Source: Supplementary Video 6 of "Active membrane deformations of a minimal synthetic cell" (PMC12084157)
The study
The authors build a cell-free "minimal cell": a giant lipid vesicle (typical mean radius about 25 µm) enclosing short stabilised microtubules, kinesin motor tetramers, the crosslinker anillin and ATP. The crosslinker gathers microtubules into bundles, which the motors make extend. They image membrane and microtubules together to ask how cytoskeletal forces act on a membrane.

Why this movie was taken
It is a close-up of part of one active vesicle, to look at microtubule bundles and the membrane near each other. Contents: 0.8 mg/ml microtubules, 120 nM kinesin, 1.5 µM anillin. There are no living cells. Confocal fluorescence, single panel: microtubules white, membrane red. 11 frames, 81 by 87 pixels. The printed clock runs from 00:00 to 00:25 (m:s), about 2.5 s per frame; the caption says 2 s. A white bar appears at the top left, but its length is not stated. Whether this is a single plane or a projection is not stated.

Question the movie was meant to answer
How are the microtubule bundles arranged relative to the membrane, and do the bundles or the membrane outline change over time?

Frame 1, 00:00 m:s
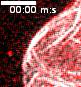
This vesicle is a closed lipid membrane around an active microtubule network. Anillin holds short, stabilised microtubules side by side (it bundles microtubules directly, PMC12402178), while each kinesin tetramer can grip two filaments and walk on both, using ATP. Where neighbouring microtubules point in opposite directions, this walking should slide them apart and lengthen the bundle. A growing bundle eventually meets the membrane, which resists through its tension and bending stiffness. The bundle may then buckle and lie along the wall, or push the wall outward if its force is concentrated at a tip. The movie tests how these two partners shape each other within seconds.

At the start, the network is already bundled. The thickest bundle follows the inner face of the membrane and shares its curvature, and its microtubule signal drops sharply toward the lower flank, where the membrane continues with little microtubule signal beside it. The view matches the vesicle of Supplementary Video 1, a confocal projection, so this drop is probably the bundle's end or a thinning rather than an exit from focus. Thinner bundles cross the vesicle's face, some converging toward the wall; in a projection they may run just under the near or far membrane rather than through the middle. The outline is smoothly convex in this field, with no clear protrusion, so any load appears spread along the wall. One frame cannot show whether the membrane bends the bundle or the bundle sets the membrane's curvature, nor whether the motors are sliding.

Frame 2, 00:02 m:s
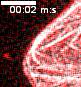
The network is rearranging within a single interval, and the membrane changes shape with it. The lower flank of the vesicle draws inward by roughly 3 to 5 µm while the part just above it stays out, so the smooth arc becomes a blunt, more sharply curved bulge. The thick wall bundle still follows the upper membrane but now bends away from it, leaving only a thin strand against the bulge. Below, a strong bundle now runs almost straight inward from near the wall, where the earlier bundles lay obliquely.

Bundles that meet the wall at an angle can load it locally, which probably favours this tighter curvature. The vesicle turning as a whole could contribute, but because the view is a projection, passage through a focal plane is a poor explanation. Motor sliding may drive the change, but such quick reorientation probably also involves bundles pivoting or releasing stored bending.

The sharp drop I read as the bundle's end now looks more like a branch point, since the faint inner strand seen there earlier has become prominent.

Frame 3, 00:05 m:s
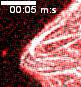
The vesicle is turning its blunt bulge into a tapered protrusion, and the bundles inside are aligning with it. Most of the sharpening comes from the lower flank, which draws well inward into a slanted edge, so the protrusion narrows from about 110° to 85° across. The tip advances only about 1 µm, no more than the outside speck shifts. Several bundles now run nearly parallel along the protrusion or fan out from the thick upper bundle, where earlier they crossed at wider angles.

This fits a mutual process: aligned bundles probably concentrate their push near the tip, and the narrowing membrane funnels them closer together. Over seconds the lipid area should barely change, so the shape change probably redistributes existing membrane, although turning of the vesicle could mimic some of it.

The thick bundle stops short of the tip, where only weak, thin microtubule signal remains, so what pushes there is unclear. The inward strand below it has faded, so my branch-point reading is less secure; this may be a bundle end after all.

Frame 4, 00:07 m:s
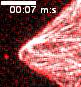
The vesicle keeps narrowing its protrusion into a cone, and the cone swings toward its upper flank. The lower membrane again moves most, drawing inward along a longer slanted edge, while the upper flank barely shifts and the tip gains little length. So far the tip forms more by the sides closing in than by a bundle pushing far outward. A membrane speck outside does not follow this motion, which argues against simple field drift, though not against vesicle rotation.

The thick bundle has straightened and now reaches closer to the tip, where a thinner, brighter microtubule strand continues from it around the inside of the apex. This makes the bundle a better candidate for holding the tip out, and suggests the "end" I debated is where it thins and bends. Motor-driven extension or elastic straightening could both explain this. Farther back, the bundle leaves the wall, and finer strands fan into the vesicle. The lower edge still has little microtubule signal, so membrane tension probably draws it between the supported regions.

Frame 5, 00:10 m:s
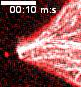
The thick bundle now extends into the apex, so the protrusion has a continuous microtubule core, where at 00:07 a thinner strand carried the last part. The bundle has pivoted toward the protrusion's axis and ends in a short hook, about 4 µm long, against the apex, which has become blunter as it moves slightly outward. The hook suggests a bundle under compression that bends where the membrane resists it. Motor-driven extension, forward sliding of the whole bundle, or gathering of neighbouring strands could each bring it there.

Behind the tip, one branch runs straight inward and another toward the upper wall. Such a splayed base probably braces the bundle, giving it something to push from.

The upper membrane, previously hugged by the bundle, now stands off it as a diffuse band and curves slightly inward between tip and vesicle body, while the lower flank keeps drawing in and the cone narrows to about 50°. Membrane suspended between a supported tip and the body would behave this way; the band is probably membrane with few microtubules behind it, seen partly face-on in the projection.

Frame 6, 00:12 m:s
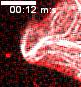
The bundle core bends sharply, probably by buckling, as the cone it supported turns into a blunt lobe. The thick bundle, nearly straight inside the protrusion at 00:10, now follows an S-shaped path: it arches behind the tip, dips to the lower corner of the apex, then turns back sharply along the inner front wall. The short hook that pointed toward the lower flank is replaced by an arm of about 15 µm toward the upper flank.

This fits a bundle that kept lengthening or being pushed forward until the membrane's resistance exceeded what it could bear, so extra length went into bending rather than outward growth. The tip indeed retreats by about 2 µm. The gain is quick beside kinesin-1 gliding of about 1 µm/s (PMC3108588), so sliding would have to add up along many filaments, or the bundle slid or swung as a whole; a second bundle could also supply the arm. Motor-driven bundles can buckle without a membrane too (PMC9730755), so compression by the wall is not the only possible cause.

The upper membrane, which I described as suspended and curving inward, now bulges outward ahead of the arm, while the lower flank draws in farther. The folded bundle probably spreads its load along the wall, and enclosed fluid may shift toward the upper side. The splayed base evidently did not keep the core straight.

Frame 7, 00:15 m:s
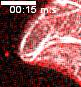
The bent bundle relaxes into a broader fold, and the membrane rounds out over it. The inner-wall arm now reaches much farther along the upper flank as a thin, dimming arc, from about 15 µm at 00:12 to about 27 µm. The upper membrane, earlier a diffuse, indented band, now follows it as a smooth convex edge. A bent bundle tends to straighten and press outward, so this probably spreads its load along the wall. Continued motor-driven extension could feed the arm, but a gain of some 12 µm in one interval is probably too large for that alone. The strands that crossed the vesicle behind the lobe are gone from there and bundles now line the upper wall, so some may have swung onto it and joined the arm.

The core keeps its S-shape but separates more clearly into strands at its bend, and near the tip one strand turns into the arm while another stops by the lower membrane. Bending probably shears the filaments apart despite anillin. The lower flank barely moves, so its inward drawing has paused, and the lower corner still protrudes.

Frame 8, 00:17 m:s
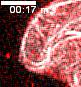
The fold opens into a wide loop, and the narrow protrusion gives way to a broad, rounded lobe. The lower flank, whose inward drawing had only paused at 00:15, now swings outward much farther than the outside speck shifts, so simple drift does not explain it. The tip hardly advances. The protruding lower corner rounds off as the core drops steeply behind it, then curves forward along the lower wall. This probably spreads over a longer stretch of membrane the load that the straighter bundle had concentrated at the apex.

The core also splits: separate strands now arch across the lobe's base, and two run side by side along the lower wall. Bending stress and uneven motor sliding could separate weakly crosslinked strands, leaving each easier to bend, although turning of the vesicle could also spread out strands that had overlapped in the projection. The front arm persists but is fainter. Along the upper wall, microtubules follow a smooth convex membrane, so bundle and membrane curvature now match around most of the lobe.

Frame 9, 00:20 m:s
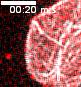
The vesicle gains a new supported site: a nearly straight bundle, about 22 µm long, now spans the upper shoulder of the lobe, and the membrane forms a corner of roughly 140° exactly where it ends. The smooth wall-and-bundle match I described at 00:17 has broken there. The membrane runs nearly straight away from the corner on its upper side and is only gently curved on the front, as a tense sheet would around a local outward push. A faint partial strand lay on this path before, so the bundle may have gathered filaments there or another bundle may have swung onto it.

The front wall retreats by about 3 µm and flattens while the lower flank bulges outward again, probably because the loop carries less load at the front and enclosed fluid is redistributed. The outside speck barely moves.

Inside, the core stands steeper and meets the new bundle at a junction. Near the lower wall it forks: one branch still curves along the membrane, while another points straight at it. Such a network can push in several directions, though in a projection branches at different depths can appear joined.

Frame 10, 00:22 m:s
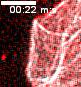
The vesicle's upper corner sharpens slightly into a peak, and the membrane in front is pulled almost straight between two supported points. The bracing bundle still ends at the peak, but its inner end has swung about 6 µm upward and it now sags in a curve, its ends closing from about 22 to 18 µm apart, as a loaded strut would when it bends. The front wall retreats while the outside speck moves the opposite way, so common drift cannot explain it. A tense membrane held out at the peak and at the loop's lower front turn would flatten like this.

The core has become one thick, smooth curve that sweeps forward and then turns up the front wall. The branch pointing at the lower membrane is no longer distinct; it may have zipped into the loop through anillin, or lie behind it in the projection. The lower flank swings far outward again, leaving the loop spanning the lobe rather than lining that wall. Displaced fluid probably fills this side as the front is drawn in, though turning of the vesicle could contribute.

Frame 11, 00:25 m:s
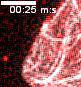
The strut bracing the upper peak gives way, and the membrane pulls that corner inward. The distance between the strut's inner junction and its outer end shrinks by roughly a quarter, from about 18 to 14 µm, yet its traced length, including the bright tip, changes little. The strut bends sharply near the wall, where that tip now lies almost along the membrane. This fits buckling under membrane load, although tilting toward or away from the viewer would also bring the ends together. The peak retreats by about 6 µm, far more than the outside speck shifts, leaving one long slanted edge.

The lower front advances slightly and is now the lobe's only clear corner, so enclosed fluid probably moves there as the peak is lost. The front-wall arm fades into patchy signal, perhaps as its filaments loosen or spread. The thick core keeps its curve, and a prominent bundle now meets its lower bend from the vesicle body, perhaps bracing this remaining corner.

Across the movie, bundles and membrane reshape each other within seconds: bundles that meet the wall end-on accompany cones and corners, while bent ones mostly accompany rounding or retreat, although the strut was already bowed when its peak was sharpest. Motor sliding probably powers this, but is not resolved here.

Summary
Anillin bundles the short microtubules, and kinesin tetramers probably slide oppositely oriented filaments apart using ATP. The membrane confines the network and resists it through tension and bending stiffness. At 00:00 a thick bundle lined a smoothly convex membrane. From 00:02 to 00:07 the lower flank drew inward and bundles aligned, shaping a cone while the tip gained little length. At 00:10 the thick bundle formed a continuous core reaching the apex, with the cone at its narrowest (about 50°). By 00:12 this core followed an S-shape with its outer end folded along the wall, probably because it buckled under compression. The lobe then rounded, and by 00:17 the bundle formed an open loop along much of the wall. At 00:20 a nearly straight strut met the membrane at a new corner, which sharpened slightly at 00:22 while the strut bowed. By 00:25 the strut was bent more sharply, its ends closer together, and the corner had retreated about 6 µm. Force probably passes repeatedly between bundles and membrane, although sliding itself and forces were not resolved.

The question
The movie answers this partly: arrangement and change are clear, but cause is not. Bundles adopt three arrangements: lining the inner membrane (00:00, 00:17), running along a protrusion toward its tip (00:07, 00:10), and meeting the wall end-on at a corner (00:20, 00:22). Both bundles and membrane outline change between frames. The outline goes from smooth arc to cone, rounded lobe, corner and slanted edge, while bundles reorient and bend (00:12, 00:25). The coincidence of strut and corner supports mechanical coupling but does not show which partner moves first. The field matches part of the vesicle in Supplementary Video 1, a confocal projection, which makes the bar about 20 µm. Loss of focus is therefore a weak explanation for vanishing strands. Depth is hidden instead: bundles that seem to cross the interior may lie under the near or far membrane, and turning of the vesicle could still contribute. The whole outline there reshapes too, while its projected area changes by only about 12%.

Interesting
First, the cone formed mainly by flanks drawing in, not by tip advance (00:02 to 00:07): its opening fell from about 110° to 70° while the tip gained less than 3 µm. A tense membrane may be tenting over a supported point. I am moderately sure of the shape change, less of its cause. Varying osmotic tension while imaging whole vesicles in 3D would test this.

Second, the core folded at the tip instead of drawing out a thin tube (00:10 to 00:12). Yet Supplementary Video 1 shows long, thin, bundle-filled tubes elsewhere on this same vesicle, and Supplementary Video 5 shows another such tube, so the membrane does not always win. Bundle stiffness, its backing and the local membrane tension may decide between folding and tube growth. Buckling is likely but unproven, since motor-driven bundles also buckle without a membrane (PMC9730755). Changing anillin concentration, and so probably bundle thickness and stiffness, should shift when folding begins.

Third, the core separated into strands at its bend (00:15 to 00:17), then appeared as one thick curve (00:22). Anillin links may release under bending and re-form, making the bundle self-repairing. My confidence is low because strands overlapping in projection could mimic both. Fast volumetric imaging with labelled anillin, with and without ATP, would show whether the same filaments separate and rejoin.

